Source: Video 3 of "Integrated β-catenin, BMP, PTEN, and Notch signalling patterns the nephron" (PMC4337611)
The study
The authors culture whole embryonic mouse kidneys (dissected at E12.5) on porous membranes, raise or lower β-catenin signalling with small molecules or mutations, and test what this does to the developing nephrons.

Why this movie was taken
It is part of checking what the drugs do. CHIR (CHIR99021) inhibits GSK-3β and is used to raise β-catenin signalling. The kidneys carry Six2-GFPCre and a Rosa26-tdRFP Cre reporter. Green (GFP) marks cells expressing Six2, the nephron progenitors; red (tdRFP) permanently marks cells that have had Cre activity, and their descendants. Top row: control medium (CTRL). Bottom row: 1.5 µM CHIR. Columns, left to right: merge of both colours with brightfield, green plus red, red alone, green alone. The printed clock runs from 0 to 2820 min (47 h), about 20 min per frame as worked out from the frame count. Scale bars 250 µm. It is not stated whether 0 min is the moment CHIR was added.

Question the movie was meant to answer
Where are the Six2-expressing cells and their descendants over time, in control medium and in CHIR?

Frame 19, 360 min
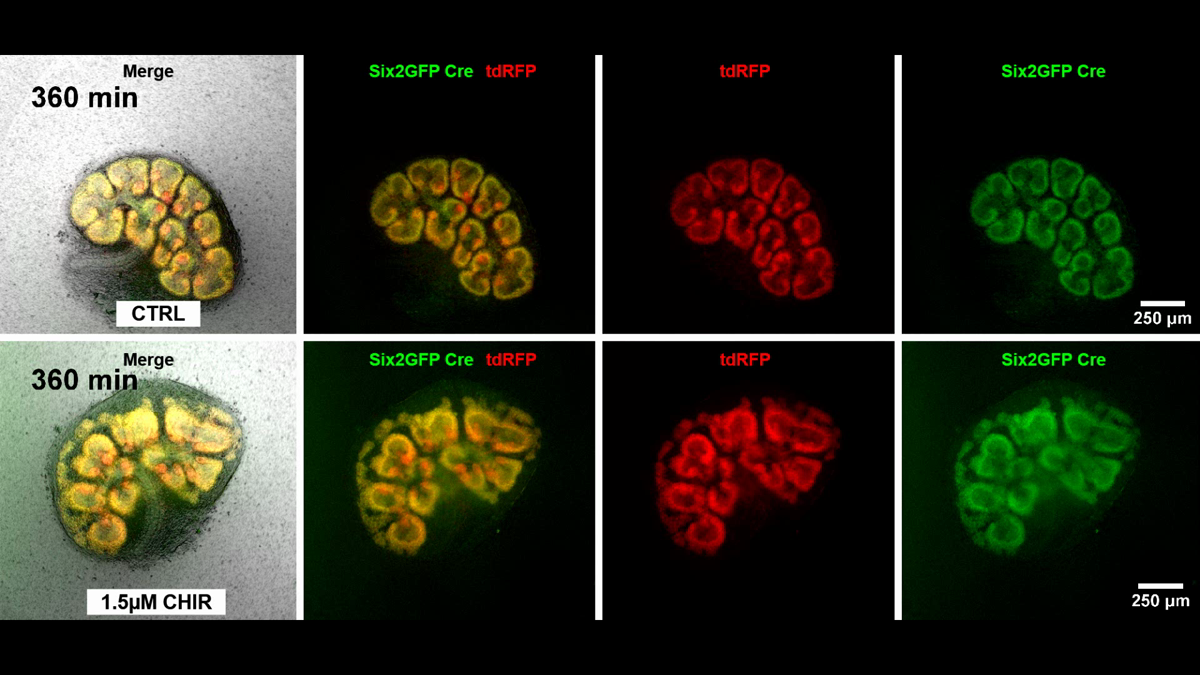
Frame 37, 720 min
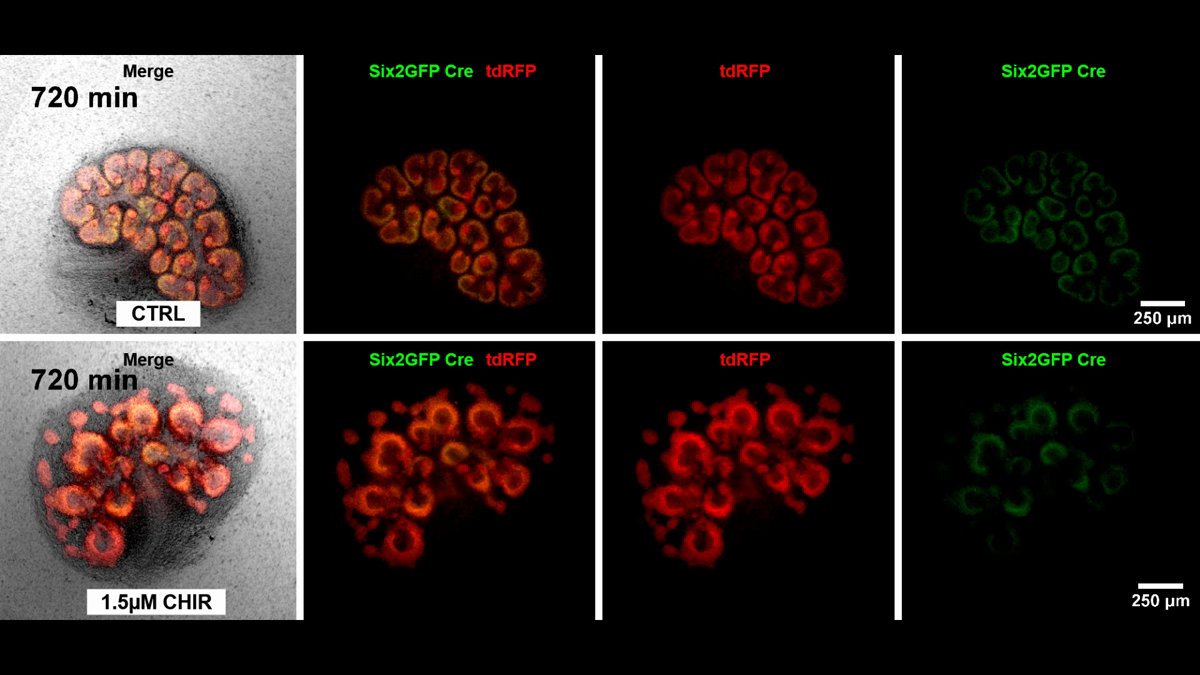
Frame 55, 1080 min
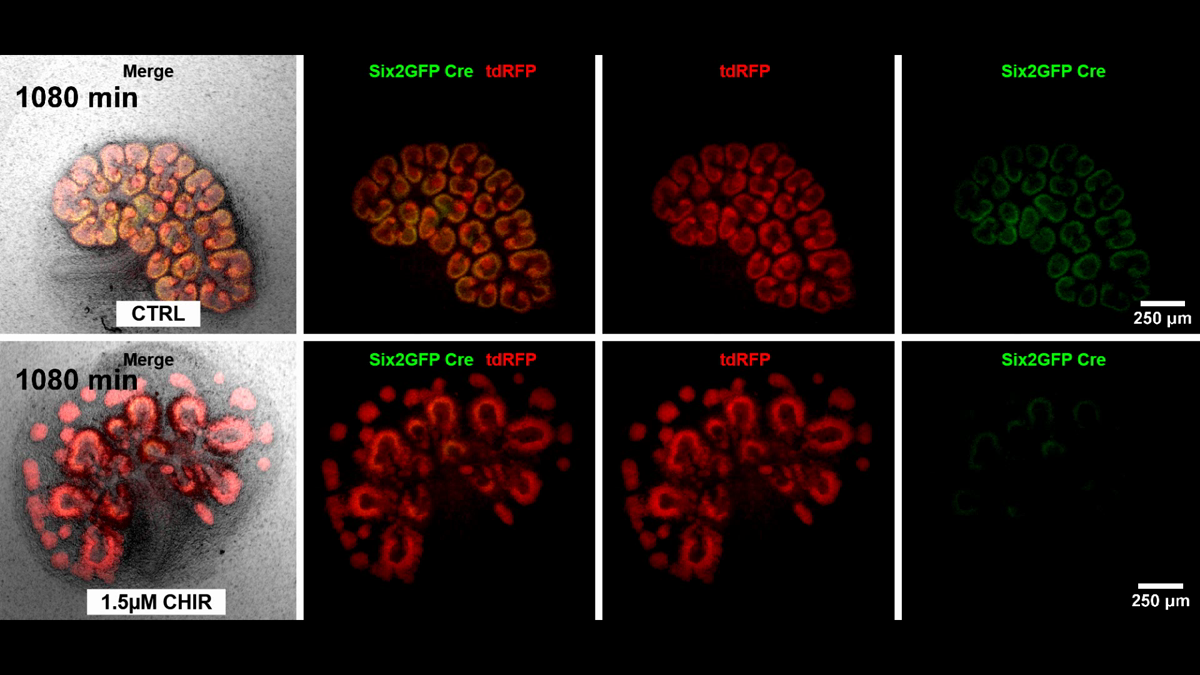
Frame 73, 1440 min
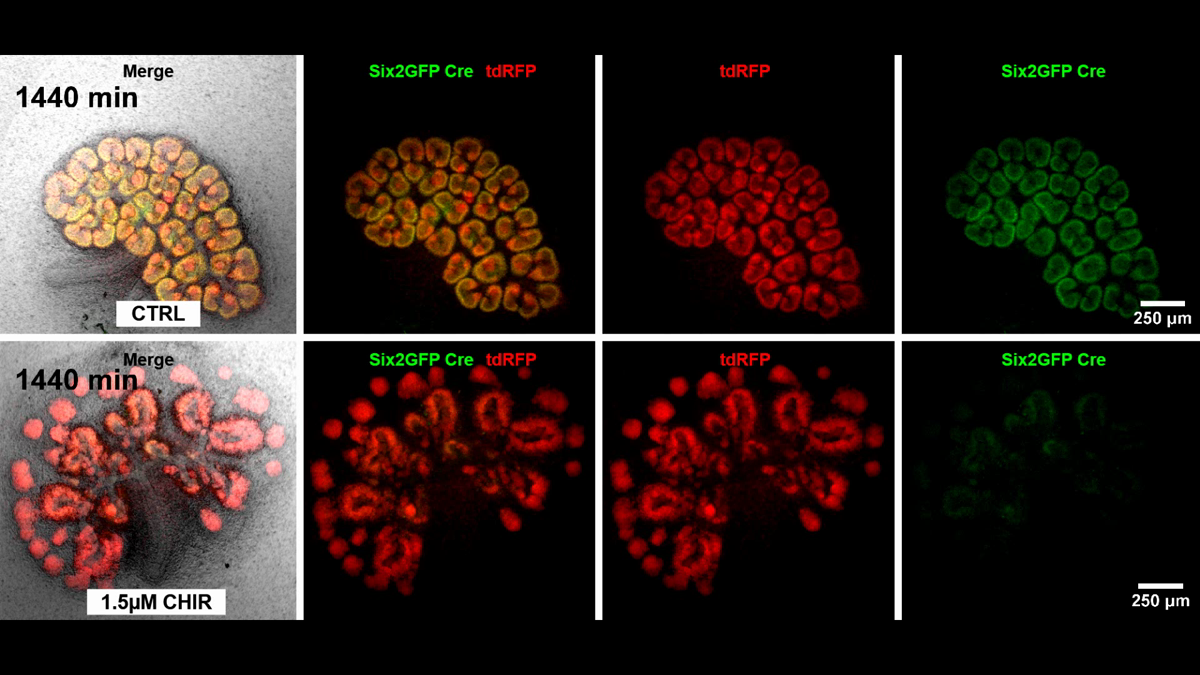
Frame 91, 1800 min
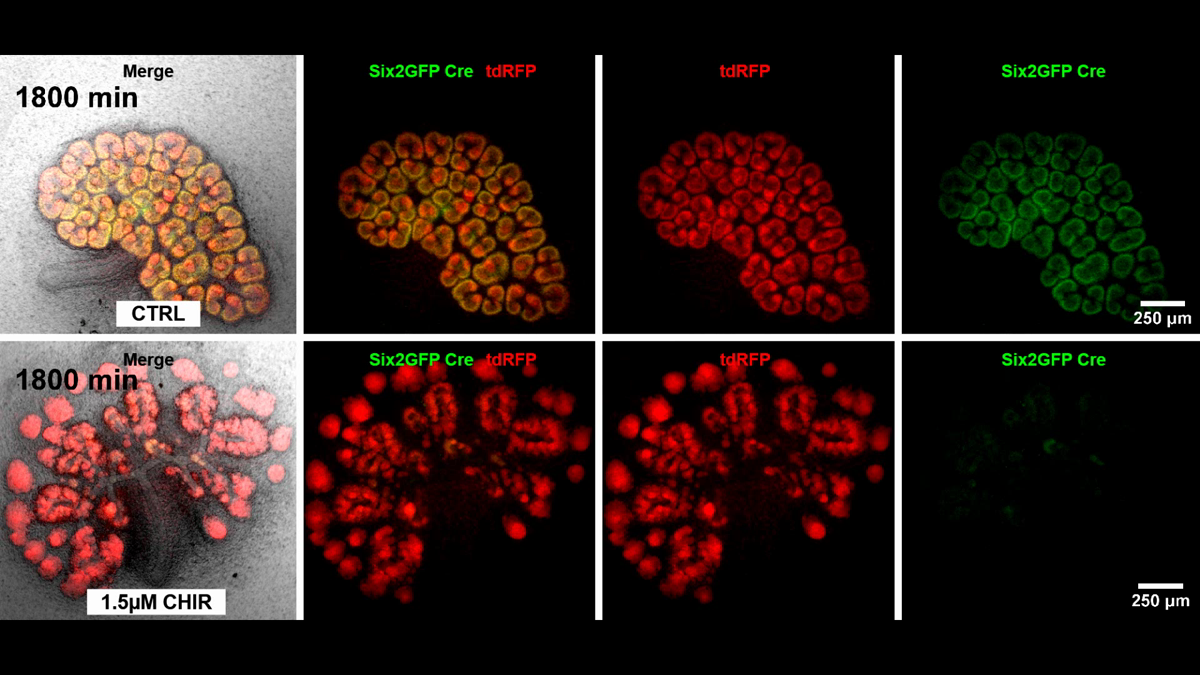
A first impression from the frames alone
The radial order of Six2 in CHIR is the reverse of the control: last expression lies against the bud. Frames: in control, GFP forms the outer rim of each cap and tdRFP-rich, GFP-poor cells sit in the inner folds. In CHIR at 800-1520 min, the remaining GFP forms arcs on the collar face next to the presumed tip, with tdRFP-only cells outside, although the earliest tdRFP-rich patches at 0 min were on inner cap sides. The arcs exceed equally tdRFP-bright clumps at 1280-1320 min. Established: the bud supplies Wnt9b and FGFs, which support renewal and can also promote induction. Inference: under uniform GSK-3 inhibition, a short-range bud signal may delay Six2 loss, so contact with the bud would retain cells. Lower drug exposure deep in the tissue, or greater thickness next to the tip, could give the same pattern.

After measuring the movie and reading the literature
Six2 signal fades from kidney edge inward
In one drug-treated kidney the last green progenitor signal appears as arcs around the bud tips, but at 1280 min it follows distance from the organ's edge better than distance from the bud, and the clean reversal inside each collar is largely exaggerated by a changing background subtraction.

There is one CHIR kidney with Six2 and no replicate, no bud marker in this movie and no per-cell count, so cause is untested throughout.

Nephron progenitors cap the ureteric bud tips and lose Six2 as they form nephrons; CHIR pushes them all that way. The first reader saw the last Six2-GFP as arcs against the bud and proposed that bud contact protects progenitors.

The arcs are visible from 720 to 1120 min, but the display sharpens them. Green drops abruptly in both kidneys at once, and in control the change is a nearly pure subtraction (slope 1.01, intercept -37), which removes dim green first. Green and red peak at the same radius until 800 min and again at 1280 min.

If the bud retained Six2, the inner face of a collar should stay greener on every side. At 1280 min and equal red it does so on outward walls in 4 of 11 tips (opposite 1), lateral walls in 5 of 11 (opposite 0), and inward walls in 2 of 10 (opposite 3). At 640 min lateral walls already favoured the inner side in 9 of 11, so much of the bias precedes the loss. Against my reading, outward walls favoured it 7 to 0 at 800 min, the raw ratio later rose in 4 of 7 tracked tips, and the depth slope has opposite sign in control.

Detached marginal clumps do lose green sooner: 8 of 8 lie below the median bud tip at 1280 min, though only 4 of 8 below the lowest, and 3 of 11 bud-bound tips sit within the clump range. The better predictor is the organ edge. Among collars alone, explained variance rises from 0.30 to 0.60 with edge distance and to 0.38 with tip distance (difference 0.21, interval 0.07 to 0.36); tips rank by edge distance (rho 0.655, n = 11). The control shows no such gradient (added 0.01 or less), which corrects my earlier stress on imaging: brightness explains 71% of CHIR green at 800 min but 28% at 1280 min. The tip ranking was partly present at 640 min (rho 0.583), so thickness, haze and tdRFP build-up are not excluded.

The paper shows faint 24 h green inside the tree-bound zone and reports that peripheral and tree-bound structures both come from Six2+ cells; its other CHIR figures that I viewed lack Six2. The nearest paper uses the same reporters under PI3K inhibition. What remains is a margin-first loss in one kidney, cause unknown; sectioned SIX2 counts against edge and bud distance would test it.

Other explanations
1. Short-range bud signal or attachment retains Six2 (about 12%). For: 8 of 8 marginal clumps below the median tip at frame 65; Six2 cells need bud cells in re-aggregates (PMC4468097). Against: 4 of those 8 overlap the tips; 3 of 11 bud-bound tips are as low as clumps; inward walls show no inner excess; tip adds less than edge.

2. Imaging only: thickness, tdRFP as a poor divisor, central autofluorescence, clipping (about 25%). For: inner excess and part of the ranking precede the loss (frame 33); additive display steps. Against: control edge gradient is absent (added R2 0.01 or less); but the control has a different shape and outline method, so it is not a perfect match.

3. Cause of margin-first loss: drug access, cell density, niche signals or age of caps. All untested. LEF1 in 1.5 µM CHIR is bright in peripheral structures and also in many internal ones, so it does not decide.

4. Lower beta-catenin response beside the bud: cannot tell; the bud outshines its collar in Video 8.

5. Panel misregistration: under 5%; shifts measured and corrected to about 1 px.

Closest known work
Nearest: PMC4400645 (opened, passages). Same Six2-CreGFP; Rosa26-tdRFP cross; PI3K inhibition gives ectopic induction and near-complete SIX2 loss; 1.5 µM CHIR induces isolated mesenchyme without bud. What is left as new: the spatial order of Six2-GFP loss in CHIR, not found in the passages read.
PMC4468097 (opened): Six2+ cells persist around bud and are lost without it; no CHIR, no time-lapse.
PMC7924951 (opened): low CHIR keeps Six2, high CHIR lowers it in cultured progenitors; no organ geometry.
PMC6281319 (opened): Wnt11 mutants lose stable tip attachment and differentiate early; genetic, no CHIR.
PMC6363379, PMC11416353: not opened, abstract openings only.

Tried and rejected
Raw green/red against depth: a subtracted offset makes dim rims look green-free. Restoring the full offset: also restores background, so used as a bound. First red-matched collar comparison: mixed lumen haze with wall, replaced by ray flanks. Outward rays alone: direction is confounded with organ edge, so lateral and inward walls were added. My first conclusion that the pattern is mainly an imaging effect: narrowed after the control edge test came out against it. Limits: T6, T8, T10 and T11 were kept at fixed frame-41 positions; tip centres were picked by eye. Video 8 for bud-adjacent signalling: swamped by bud. Videos 4 and 5: no Six2.

